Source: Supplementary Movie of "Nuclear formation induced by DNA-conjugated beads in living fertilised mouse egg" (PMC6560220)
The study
The authors microinject micrometre-sized beads coated with DNA into living fertilised mouse eggs, and use live imaging, immunostaining and electron microscopy to ask how the egg responds to this foreign DNA. Beads without DNA are the control.

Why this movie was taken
It documents the bead injection method. The egg is from ICR mice, fertilised in vitro; in the protocol, beads are injected about 6 h after insemination. The beads are streptavidin-coated and magnetic, about 2.8 µm across, and are loaded in a glass micropipette about 3 µm wide, driven by a piezo micromanipulator. The injection target is the cytoplasm, avoiding the pronuclei and polar bodies; the zona pellucida surrounds the egg. Single panel, transmitted light, with no fluorescent marker visible. Whether these are DNA-beads or control beads, how many are loaded, and whether this egg had an earlier mRNA injection are not stated. No clock or scale bar is printed; frame interval unknown.

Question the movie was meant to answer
How is bead injection carried out, and what happens to the egg and the beads during it?

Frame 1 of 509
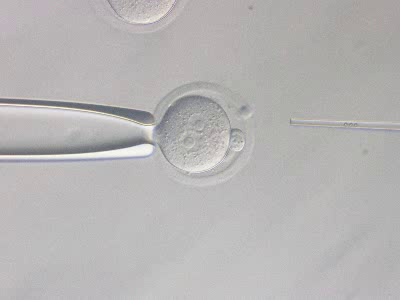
This fertilised egg is a one-cell embryo at rest between meiosis and its first cleavage: sperm entry has completed meiosis, and the maternal and paternal genomes are rebuilt into separate pronuclei that replicate before the first mitosis. Two smooth, rounded profiles near the centre of the granular cytoplasm are probably nucleolar precursor bodies, one per pronucleus, because each sits inside a larger, paler outline free of granules. In mouse zygotes many small precursor bodies fuse into one large one in each pronucleus [PMC6101414], which fits the roughly 6 h stage. A polar body, the discarded product of meiosis, sits against the egg in the perivitelline space, inside an intact zona pellucida. The small body near the outer zona could be another polar body remnant or attached debris.

The egg's cytoplasm holds a maternal store of proteins, including histones and nuclear envelope components, that it uses to build pronuclei. The experiment asks how this machinery treats foreign DNA presented on a bead, away from the egg's own chromatin.

For now the egg is uninjected. Suction from the holding pipette grips the zona and draws the near side of the egg slightly toward its mouth, while the rest of the surface stays smooth and round. Three beads wait in single file in the injection pipette outside the zona, on the polar body's side, so the needle must avoid that cell as well as the pronuclei.

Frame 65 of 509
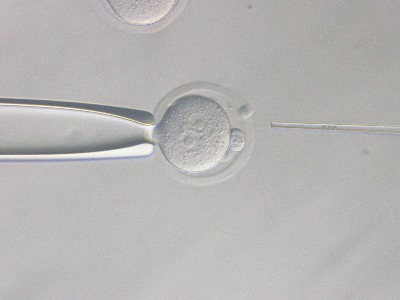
The egg has not yet responded to anything: its outline, the two rounded profiles in its cytoplasm and the polar body all hold their places, so the suction on the zona is a steady load that it tolerates without visible deformation beyond the initial pull. Pronuclear growth and migration normally take hours, so their stillness is expected if this is a brief handling sequence, though the frame interval is unknown.

Only the injection pipette has moved, waiting at first and then advancing late in the interval, with its three beads still in single file well behind the tip. It remains outside the zona, on a line between the polar body and the small outer body, so any DNA on the beads is still out of reach of the egg's cytoplasm. The next barrier is the zona, a glycoprotein matrix that is known from other work to harden after fertilisation, which is probably why piezo pulses are used to pierce it.

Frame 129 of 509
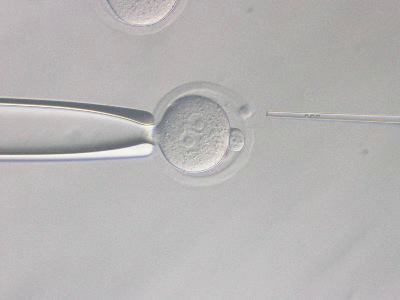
The egg's outer coat has now been breached, while the egg itself remains uninjected. The pipette tip met the zona, worked slowly through it between the polar body and the small outer body, paused at about the perivitelline space and then withdrew. A narrow band with sharp edges, about as wide as the pipette, now crosses the zona where the tip passed and was absent before, so the glass probably cut a channel rather than sliding over or under the coat. The zona, egg and polar body were pushed toward the holding pipette by only a few per cent of the egg's diameter, and sprang back afterward, with no dent in the egg surface. That fits local cutting by piezo pulses rather than a blunt push, although the pulses themselves can't be seen.

The beads report fluid flow in the pipette: they drifted back from the tip as it entered, then moved well forward once it was outside. Suction probably drew in a core of zona glycoprotein that was then expelled, keeping it out of the cytoplasm. All three beads remain in the pipette, and the plasma membrane is the barrier still to cross.

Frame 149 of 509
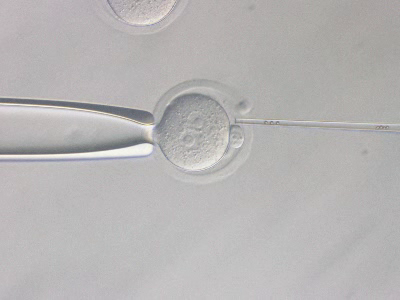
The egg's plasma membrane is now the last barrier to the beads, because the injection pipette has gone back through the zona and lies in the perivitelline space beside the polar body. The tip slid through without denting the zona, which strengthens the earlier reading that a hole had been cut. As the tip then shifted away from the polar body, the zona and egg tilted slightly with it, so the needle is probably held in the coat rather than passing above or below it.

The three leading beads crept closer to the tip, unlike their backward drift during the first entry. This fits gentle outward pressure, with no need to draw in a zona core again. A second cluster of beads is now visible farther back, so the three noted earlier were only the leading group.

The egg surface remains smooth and undented, its paired rounded profiles are unchanged, and no bead has left the pipette.

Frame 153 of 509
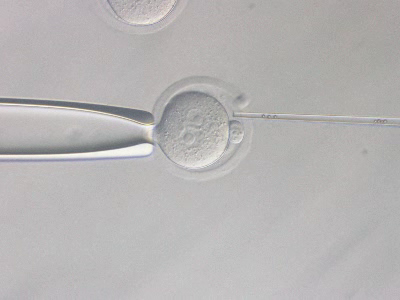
The egg is being turned as a unit by the needle lodged in its coat, and it is still uninjected. As the pipette shifts sideways, away from the polar body, the zona, egg and polar body all follow it while the side gripped by suction stays put, so the whole embryo tilts about the holding pipette. This strengthens the reading that the shaft passes through the zona. The paired rounded profiles move with the cytoplasm and keep their spacing, which suggests that the load is carried mainly by the tough zona and does not noticeably shear the egg's interior.

The tip travels slightly farther than the egg does, widening its clearance from the polar body. This is probably the operator's aim, although the needle's line still runs close to one of the rounded profiles.

The leading beads keep nearly the same distance from the tip, so their forward creep has all but stopped and the pipette pressure is probably near balance. The plasma membrane remains smooth and undented.

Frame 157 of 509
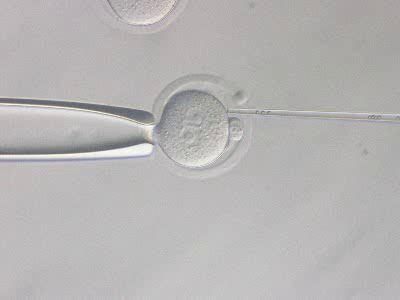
The egg's plasma membrane now appears to be in contact with the needle, but it is still closed and no bead has entered. The tip has crossed the last narrow strip of perivitelline space and reached the egg surface just beside the polar body. The outline there shows no clear dent, so the membrane and its underlying actin cortex are probably bearing little force yet. Contact is judged from a projected edge, so a small gap in depth remains possible.

The zona, egg and polar body again tilt slightly with the needle as it shifts away from the polar body. The advance itself does not visibly push the egg toward the holding pipette, which fits a tip sliding through an existing hole in the zona.

The leading beads move in with the pipette and keep almost the same distance from its tip, so there is no sign of outflow into the perivitelline space. The rounded profiles in the cytoplasm keep their arrangement, with no visible response to the contact.

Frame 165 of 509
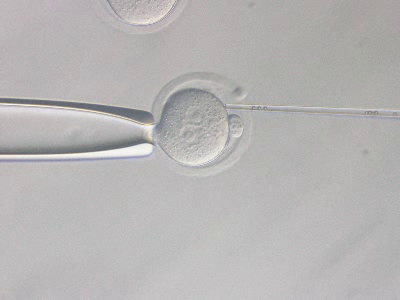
The egg is still closed and uninjected, with the needle resting against or almost touching its plasma membrane. The tip slides along the egg surface away from the polar body, and the zona, egg and polar body follow only part of the way. The needle therefore gains clearance from the polar body, probably so that the coming thrust spares it. The surface bends neither inward nor around the tip, so the needle is not yet pressing hard on the membrane and its actin cortex, and the whole-egg tilt is probably still transmitted through the zona.

The leading beads creep steadily toward the tip, by less than a bead's width, and the cluster behind advances with them. Slight outward pressure therefore persists, a little more than the near balance I suggested earlier, though no bead leaves. The paired rounded profiles keep their spacing and shape, which suggests the cytoplasm is not being sheared.

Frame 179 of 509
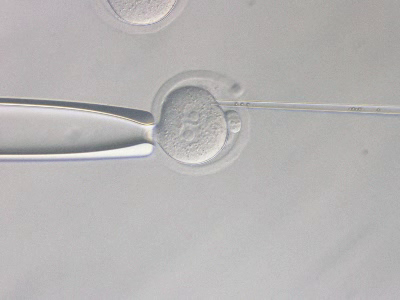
The needle has begun to press into the egg, and the surface is yielding locally while the membrane is probably still intact. After little change at first, the tip advances late in the interval and comes to lie just inside the egg's former outline, where the smooth curve beside the polar body flattens into a shallow dent. The fertilised egg's membrane and actin cortex form a compliant sheet, so a slow push would be expected to fold it inward before breaking it. I see no sudden recoil or cytoplasmic leakage to mark rupture, although a tip that has already entered could look similar in projection.

The leading beads move closer to the tip, and the cluster behind advances in parallel, so outward flow has probably increased to bring them near the opening. All three remain in the pipette. The zona and polar body tilt with the needle, and the paired cytoplasmic profiles keep their spacing, so deformation stays close to the contact.

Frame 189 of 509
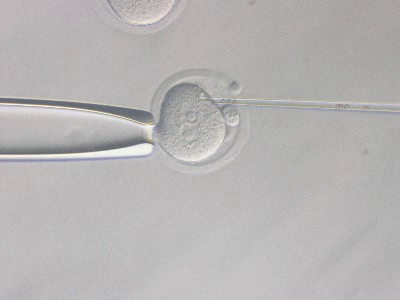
The egg's membrane is now being carried inward by the needle and is probably still unbroken. The tip advances early in the interval to roughly a fifth of the egg's diameter inside its outline, and more slowly afterward. A sharp wedge then develops beside the tip, on the side away from the polar body, while the surface next to the shaft flattens. This looks like a pocket of membrane and actin cortex folding around the needle, so the tip can appear deep in the egg while remaining topologically outside it. I see no recoil or leakage, but a projected view cannot rule out a small puncture.

The leading beads travel inward with the pipette but gain no ground on its tip, so the outward flow I inferred has stalled or was overestimated. Holding the beads back would make sense until the membrane is broken, since release now would leave them outside the cytoplasm. The paired profiles keep their spacing, so the strain remains local.

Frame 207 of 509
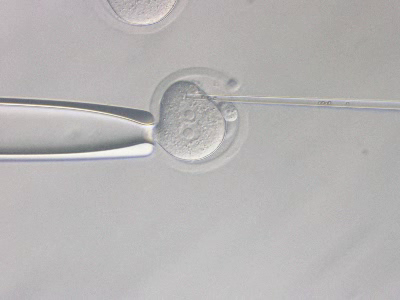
The egg's surface is probably still folding inward ahead of the needle rather than breaking. The tip advances to more than a third of the egg's diameter, and the open wedge beside it narrows to a small notch at the shoulder as the cytoplasm comes to hug the shaft. Either the membrane pocket is closing around the glass, or the membrane has broken and sealed against it. I favour an intact pocket, because a notch still opens toward the perivitelline space, the surface between the shaft and its far shoulder stays flattened, as if under tension, and I see no recoil or leakage. In mouse eggs, piezo pulses are used to penetrate the zona and the cell membrane [PMC8446388].

The three leading beads now gain on the tip, mostly late in the interval, so gentle outward flow has resumed. They reach the egg's outline, with the first appearing inside it, but all remain in the pipette. The zona and polar body tilt with the needle. The paired profiles stay round and evenly spaced, so the tip passes clear of them and the strain remains local.

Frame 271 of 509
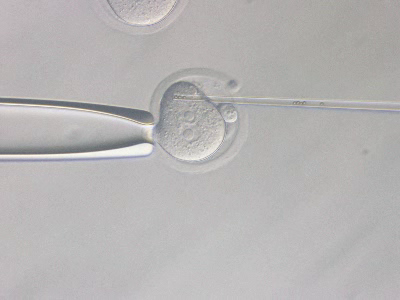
The egg is still probably folding its membrane around the needle rather than letting it through, although the tip now lies most of the way across this side of the cell. After an early push the needle keeps creeping inward, by about a tenth of the egg's diameter, and the surface between the shaft and its shoulder stays flattened and taut throughout. A broken membrane would be expected to relax back toward a rounded outline, so I still favour a deep, intact pocket, though a small sealed puncture cannot be excluded. Stretching the membrane this far probably prepares it to break under a piezo pulse.

The three leading beads move quickly toward the tip early on, then stop gaining on it and simply ride inward with the creeping glass, in single file at or just behind the opening. The rear cluster follows the same pattern, which fits outward flow being throttled back to hold the beads there. Releasing them into an unbroken pocket would leave any DNA outside the cytoplasm.

The paired profiles keep their shape and spacing, and the polar body is spared, so the strain remains local.

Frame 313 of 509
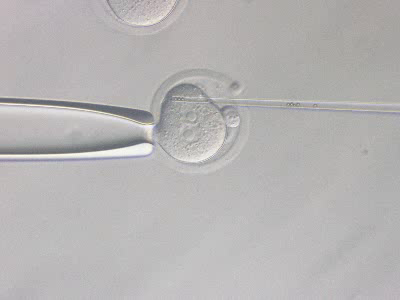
The egg's membrane has probably broken in this interval. At about frame 294, with the needle held still, the surface beside the shaft springs outward by roughly 2% of the egg's diameter within three frames, and the polar body shifts with it, while the profile farther from the shaft does not move. A stretched pocket that tears at its tip would release tension this way. A fold slipping along the glass could look similar, and no piezo pulse is visible.

The leading beads give a second sign. As the surface springs back they are driven away from the opening by about one bead's width over some eight frames, then creep forward again. The rear beads stay still during that retreat, so suction along the whole pipette is an unlikely cause; cytoplasm pressing into a newly opened mouth is more likely, though not proven. Outward flow then resumes, moving the rear beads first and farthest.

The egg goes on relaxing slowly, as a viscous cell would, but it doesn't round up: the surface between shaft and shoulder is still flattened, so much of the fold probably remains around the glass. No cytoplasm leaks, and the paired profiles stay round.

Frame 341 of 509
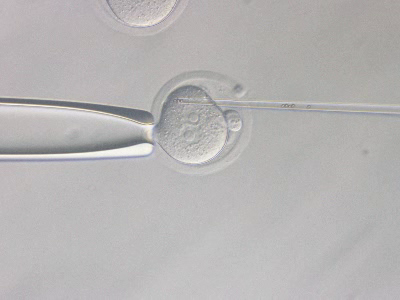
The egg is probably beginning to receive the beads. Outward flow carries the three leading beads up to the end of the glass near the far cortex, and late in the interval the first appears just beyond the visible ends of the needle's walls, with the second close behind. The tip is faint and may have tilted in depth, so I can't place the first bead outside with certainty, but it has gained on the glass rather than stood still. The rear beads advance steadily over the same period and then stop, as expected if the flow is cut once delivery starts.

The needle then eases back slightly and drifts toward the polar body's side, and the zona, polar body and paired profiles follow. The surface beside the shaft relaxes outward as the glass retreats. This time the needle's own movement is enough to explain the relaxation, unlike the earlier sudden spring-back.

The surface between shaft and shoulder is still flattened, so the fold around the glass persists whether or not its tip is open. The profiles stay round and close together, so the egg's interior shows no visible distortion around the probable pronuclei.

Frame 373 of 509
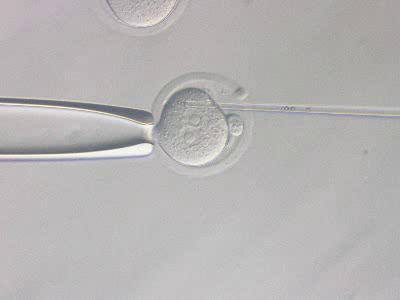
The egg's surface now follows the needle elastically while the beads are worked free. The needle eases back by about 5% of the egg's diameter, pushes in again by a little more, then draws back a second time. The surface beside the shaft bows outward, returns and bows outward again in step with it. The rounder outline in the last frame therefore reports this withdrawal and is not by itself a sign of rupture.

The leading beads still move with the glass, much farther than the nearby cytoplasm does, so they are not yet anchored in the egg. The first two lie beyond the visible ends of the needle's walls and the third sits at about the mouth, and the row kinks out of single file now that the bore no longer confines it. Working the needle back and forth may help to shed the beads, though that purpose is a guess.

The rear beads shift mainly with the pipette, so little fluid is being pushed out. I see no cytoplasmic leakage, and the paired profiles and polar body only tilt with the needle, so any breach is probably sealed around the glass.

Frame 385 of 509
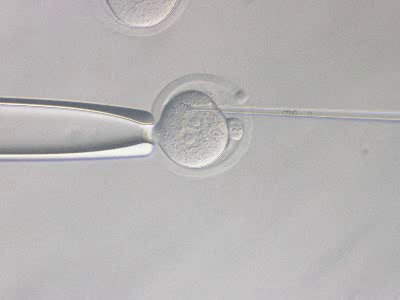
The egg is starting to hold the beads as the needle leaves them. At first the beads creep back with the slowly withdrawing glass. Then the needle swings toward the polar body's side and the row turns into an oblique chain: the bead farthest from the glass moves least, about as little as the nearby rounded profile, while the bead at the mouth moves as far as the shaft. The outer beads are therefore probably gripped by the egg's interior and the innermost still by the needle, with all three at or beyond the opening.

Viscous cytoplasm entered through a broken membrane could hold them like this, and so could a closely folded pocket of membrane around them. The earlier spring-back of the surface with the needle still makes a broken membrane more likely, but does not settle it.

The egg surface remains flattened between shaft and shoulder. The rear beads gain little on the tip, so there is no sign of a strong outflow. The zona and polar body tilt with the needle, the paired profiles stay round, and no leakage is visible.

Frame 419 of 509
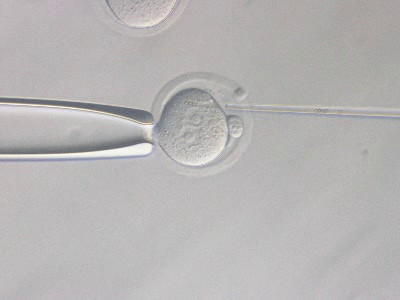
The egg has now taken up the beads. Until about frame 400 the withdrawing needle still draws them back toward the entry site, by less than a tenth of the egg's diameter. Its open tip then parts from them and recedes through the cytoplasm while they stay put. In the last frame the tip jumps out into the perivitelline space, leaving the three beads as a short row. They lie beneath the flank away from the polar body, only a bead's width or two from the outline of the nearer probable pronucleus in this projection.

The parting shows that the egg now holds the beads more firmly than the glass does, as expected in viscous, cytoskeleton-filled cytoplasm reached through a broken membrane. An intact pocket would be expected to unfold and carry the beads outward, yet a clear, tapering track runs from the entry site to the beads where the needle lay. It could be injected medium or a lasting fold of membrane, so I can't prove they are free in the cytoplasm.

The rear beads retreat with the pipette, so little extra fluid was probably injected. The entry site stays flattened, but no cytoplasm escapes. The wound has probably resealed, which in other cells depends on calcium and membrane traffic [PMC4814109].

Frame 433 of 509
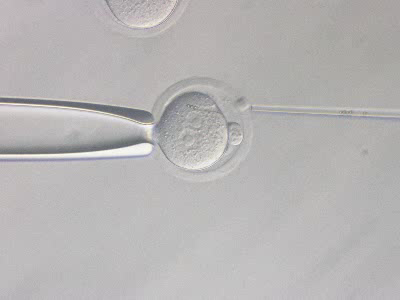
The egg keeps its beads as the needle leaves its coat, so the delivery is holding. The tip slides back through the perivitelline space and the zona, ending at about the zona's outer edge. As it exits, the zona, egg and polar body swing together toward the polar body's side within two or three frames while the needle hardly shifts sideways. This looks like elastic recoil of a coat the shaft had been holding askew, which supports the earlier reading that it pierced the zona.

The three beads move with the cytoplasm and stay in a row beneath the flank away from the polar body. A clear, tapering track still joins them to the flattened entry site: it is about as wide as the shaft at the surface and narrows toward the beads. Its two edges don't close now that the glass has gone. It may be medium left in the needle's path, or a remnant fold of membrane, so I can't prove the beads are free in the cytoplasm.

No leakage follows, consistent with a sealed membrane, although the cortex hasn't fully rounded up. The remaining beads keep their distance from the tip, so flow is near zero.

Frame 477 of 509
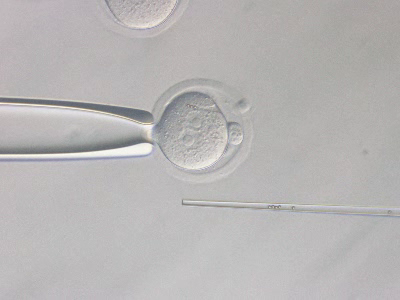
The egg holds its shape, and its beads, with the needle completely gone. The pipette pulls well clear of the zona early on, then swings around to lie beside the embryo, so glass no longer supports or deforms the surface. The three beads stay in their short row beneath the flank, with no visible drift, which fits capture in viscous cytoplasm but also a closed membrane fold.

The entry site is still somewhat flattened, and the clear, tapering track from it to the beads keeps its shape. With no needle pulling, this must be residual structure in the egg itself: a remnant membrane fold, or medium left in the needle's path beneath a slowly relaxing cortex. I still can't tell whether the beads are entirely free in the cytoplasm. The coat also keeps a narrow band where the needle passed, as expected for a passive protein matrix that doesn't heal.

The egg shows no leakage, swelling or collapse, strengthening the case for a sealed membrane. The paired profiles and polar body look unchanged. Any response to DNA on the beads, such as chromatin or nuclear envelope assembly, would be invisible here.

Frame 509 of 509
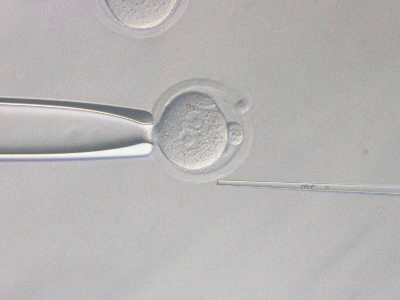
The egg ends the movie intact, with its three beads lodged in a short row beneath the flank away from the polar body. It shows no visible change over this interval: the beads, paired profiles and polar body keep their places, and there is no leakage, swelling or collapse. This supports a resealed membrane, though not long-term survival, since the movie stops soon after injection by an unknown amount of time.

The entry site remains slightly flattened, and the clear, tapering track to the beads persists without narrowing. The cortex has therefore not fully recovered its curve, and a membrane fold leading to or around the beads still can't be excluded.

The pipette only moves alongside the zona without visibly deforming it, and the beads left inside keep their distance from its tip, so flow is close to zero. The egg shows no visible reaction to the beads themselves. Chromatin or nuclear envelope assembly on any DNA they carry would need fluorescent markers or electron microscopy, and probably more time, to detect.

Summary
A fertilised mouse egg is a compliant cell: a stretchable membrane and actin cortex enclose viscous cytoplasm, inside a tougher zona. Times are frame numbers, because the frame interval is unknown. The egg starts uninjected, with two rounded profiles that are probably nucleolar precursors, one inside each paler pronucleus (frame 1). The needle cuts through the zona and leaves a visible band there (by 129), re-enters by 149 and touches the egg by about 157. The surface then folds inward rather than visibly breaking (179–271). At about 294, with the needle still, the surface suddenly springs outward a little and the leading beads are pushed back from the opening, so the membrane probably breaks then. The beads emerge from about 334 to 396, while the surface follows the needle's movements elastically. From about 400 the tip recedes and three beads stay behind; it leaves the egg at 419 and the zona by about 436. At 509 the egg holds the beads without leakage, swelling or collapse, so its membrane has probably resealed, although the entry site remains flattened and a clear, tapering track leads to the beads.

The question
The movie answers this largely. It clearly shows the delivery route: suction holds the zona (frame 1), the needle passes beside the polar body (157), pushes deep into the egg away from the paired profiles (207), and leaves three beads there (400–419, still present at 509). The remaining beads leave with the pipette, so only part of the load is delivered. The beads come to rest beneath the flank away from the polar body, close to the outline of one probable pronucleus. The egg bends, tilts and largely regains its shape. Membrane rupture is inferred from the spring-back at 294. Piezo pulses and resealing are not directly visible, nor is proof that the beads lie free in cytoplasm. Later survival and any response to DNA are not shown.

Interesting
1. A clear track, as wide as the shaft at the surface and narrowing toward the beads, stays unchanged after the needle leaves (419–509). It could be a membrane fold or medium in the needle's path. Its persistence is clear, but its cause is not. A fold would matter, because membrane around beads could be mistaken for newly assembled envelope. Membrane and actin markers, an external impermeant dye and early electron microscopy would distinguish these.

2. The egg's surface springs outward by about 2% of its diameter in three frames while the needle is still, and the leading beads retreat by about a bead's width (294–302) though the rear beads don't move. The event is clear; rupture is the likeliest cause, with slipping of the fold along the glass as an alternative. Synchronised piezo records and an external dye could test this.

3. The beads move with the glass until about 400, then stay in a short row without drift (to 509). Viscous cytoplasm, bead adhesion or a membrane fold could hold them. Because they rest so near a pronucleus in projection, depth imaging would be needed to tell a response to the beads from an effect of the egg's own nucleus. Longer tracking, separately injected beads and cytoskeletal inhibitors would help.

